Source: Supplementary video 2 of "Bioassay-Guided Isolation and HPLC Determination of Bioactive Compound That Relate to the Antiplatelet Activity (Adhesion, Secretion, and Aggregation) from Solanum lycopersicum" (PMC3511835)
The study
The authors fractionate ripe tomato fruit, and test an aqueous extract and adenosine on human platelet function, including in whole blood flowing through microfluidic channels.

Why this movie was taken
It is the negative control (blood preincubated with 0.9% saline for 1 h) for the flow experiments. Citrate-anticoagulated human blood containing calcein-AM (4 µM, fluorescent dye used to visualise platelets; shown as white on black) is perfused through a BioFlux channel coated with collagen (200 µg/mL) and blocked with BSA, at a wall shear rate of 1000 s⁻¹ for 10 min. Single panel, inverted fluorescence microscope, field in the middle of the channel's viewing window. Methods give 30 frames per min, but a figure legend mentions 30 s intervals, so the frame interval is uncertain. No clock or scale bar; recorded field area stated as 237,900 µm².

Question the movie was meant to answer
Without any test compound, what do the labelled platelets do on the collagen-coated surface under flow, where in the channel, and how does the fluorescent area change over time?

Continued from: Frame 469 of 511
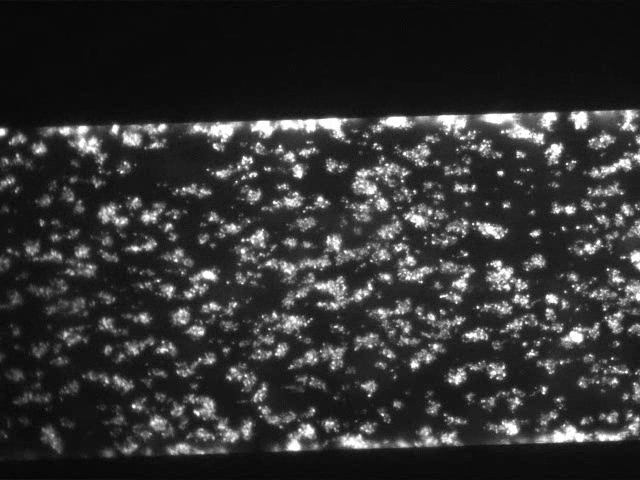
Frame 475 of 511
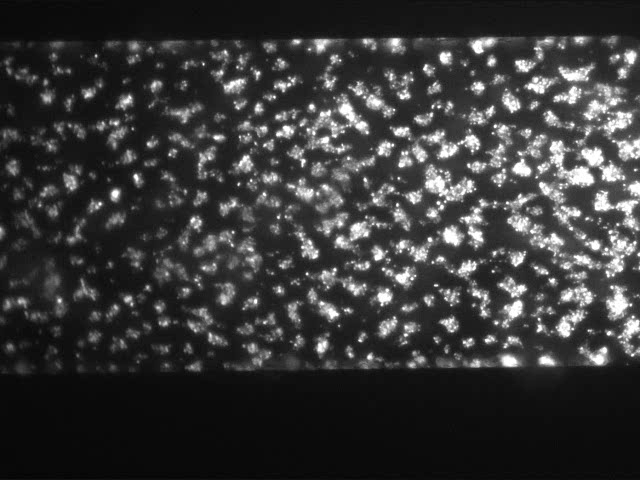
Through frame 474 the platelet deposit goes on as before; the current frame then shows another stretch of channel, or even another channel, so it cannot be read as growth. Before the change, a compact, very bright body stands near mid-channel from frame 470. Frames 470 to 474 repeat one image, so whether it arrested or was only passing cannot be told, although its compact shape, not drawn out into a streak, suggests it was slow or held at that moment. Appearing at full size fits a leukocyte or preformed aggregate from the blood better than local platelet recruitment. Established clusters keep their positions, and their softer outlines reflect focus rather than loss of platelets.

In the new stretch, the channel walls lie at a different angle and no cluster can be matched. Platelets there form many separate, compact patches across the whole width, less drawn out along the channel, with less continuous wall deposits. Patchy aggregation is therefore not peculiar to the earlier site. The difference in shape could reflect local collagen layout, flow or elapsed time; the dim side is partly defocused, so its apparent sparseness is uncertain.

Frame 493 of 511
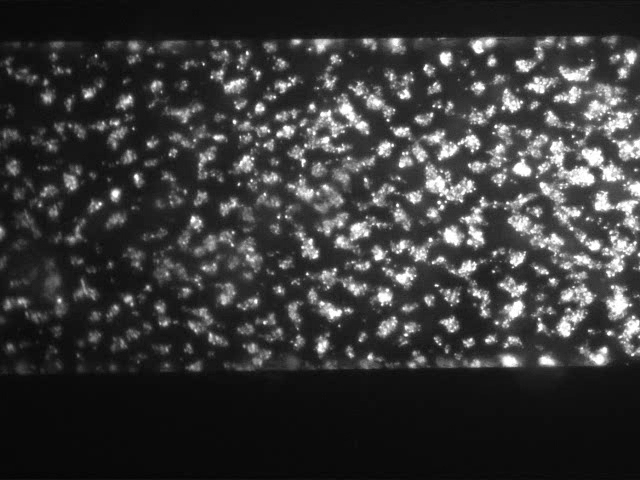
Platelets are still arriving in this stretch of channel, one or a few at a time, on a deposit that hardly moves. These frames hold only four separate images, so the long stillness between them is repetition. From each image to the next some 40 to 50 compact new points appear, scattered over the patches and their edges, while fewer than ten are lost, and nearly all of those that appear first are still there in the later images. The rate is somewhat below that of the earlier site, where the same count gave about 55 to 75. A faint streak along the channel in one image fits labelled cells passing, so blood is probably still flowing.

The patches keep their outlines and spacing, including the loose beaded rows and the compact, very bright body among the denser patches, so there is no visible contraction, merging or detachment. The short downstream steps common at the earlier site are not detected here, though three steps in time are few. New platelets that hold at once, with little loss, fit direct capture onto activated platelets through αIIbβ3, as expected on a mature deposit, and the remaining gaps between patches stay largely bare.

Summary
Whole blood flowing over collagen lays down platelets. In other work, von Willebrand factor–GPIb tethers let them translocate without holding firmly (PMC4284388), GPVI and α2β1 anchor and activate them (PMC6600290), and αIIbβ3, with ADP and thromboxane, links newcomers. Calcein shows where labelled cells are, not these steps.

Frame 1 shows few cells, but defocus hid small platelets. From frame 11 they are resolved. Up to frame 397 they accumulate gradually: lone cells turn over, anchored groups gain points and join along the flow axis, and wall deposits thicken into strips. Small points and pairs creep in short steps, about 14 to 1 away from the curved end, so blood probably enters from there and platelets slip downstream before fixing. New points last better with time: about two-thirds survive to the next image early, nearly nine-tenths late. Spreading slows by 434–469 but does not stop, and patches go on thickening. A large bright body crosses most of the field in a single image (430–433) and leaves the deposit beneath unchanged. At 475 the view changes; platelets still arrive there.

The file repeats each image about four or five times, so it holds roughly 109 images. At 30 per minute they would span under 4 min, at 30 s intervals nearly an hour; spread over the stated 10 min they would be about 5.5 s apart. Times are therefore provisional.

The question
Untreated platelets adhere firmly and build many patchy aggregates across the whole collagen floor, densest along the side walls. In the steady field of frames 100–396, occupied area rises from about 7% to 17% of the field (about 24% of the channel floor at the end). Gain per image falls from about 0.20% to 0.12% there, and to 0.08% by 434–469. No locally grown occlusive thrombus appears.

Refocusing (before 11), field shifts (87, 398, 416), the passing body and the new view (475) break any whole-movie curve, and leukocytes may add signal. In the paper's other two movies, listed as adenosine and aqueous extract, the same measure stays near 1–2% in the first and reaches about 8% in the second. That fits inhibition, but these are single runs with no labels in the frames, and the extract run forms fewer, larger clumps.

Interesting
First, some floor stays sparse although single cells arrest there and hold. Arrest may not be enough for recruitment, perhaps because collagen is too thin locally to activate platelets. The pattern is clear; the cause is a guess. Imaging labelled collagen together with platelet calcium or P-selectin, with and without ADP and thromboxane blockade, would test it.

Second, platelets step downstream before they fix. The direction is well supported, being absent across the flow and in mismatched images; that GPIb bonds cause it is inferred. Blocking GPIb or αIIbβ3 while tracking single cells at video rate would test it and show whether creep elongates the patches.

Third, bright, smooth bodies arrive abruptly beside clusters; some leave and others stay. They may be leukocytes or preformed aggregates, and the large one-image body may be an embolus smeared by motion. My confidence is low: active αIIbβ3 on collagen thrombi suppressed leukocyte adhesion at this shear rate (PMC10443630). CD45 and CD41 labels with faster imaging would separate these.

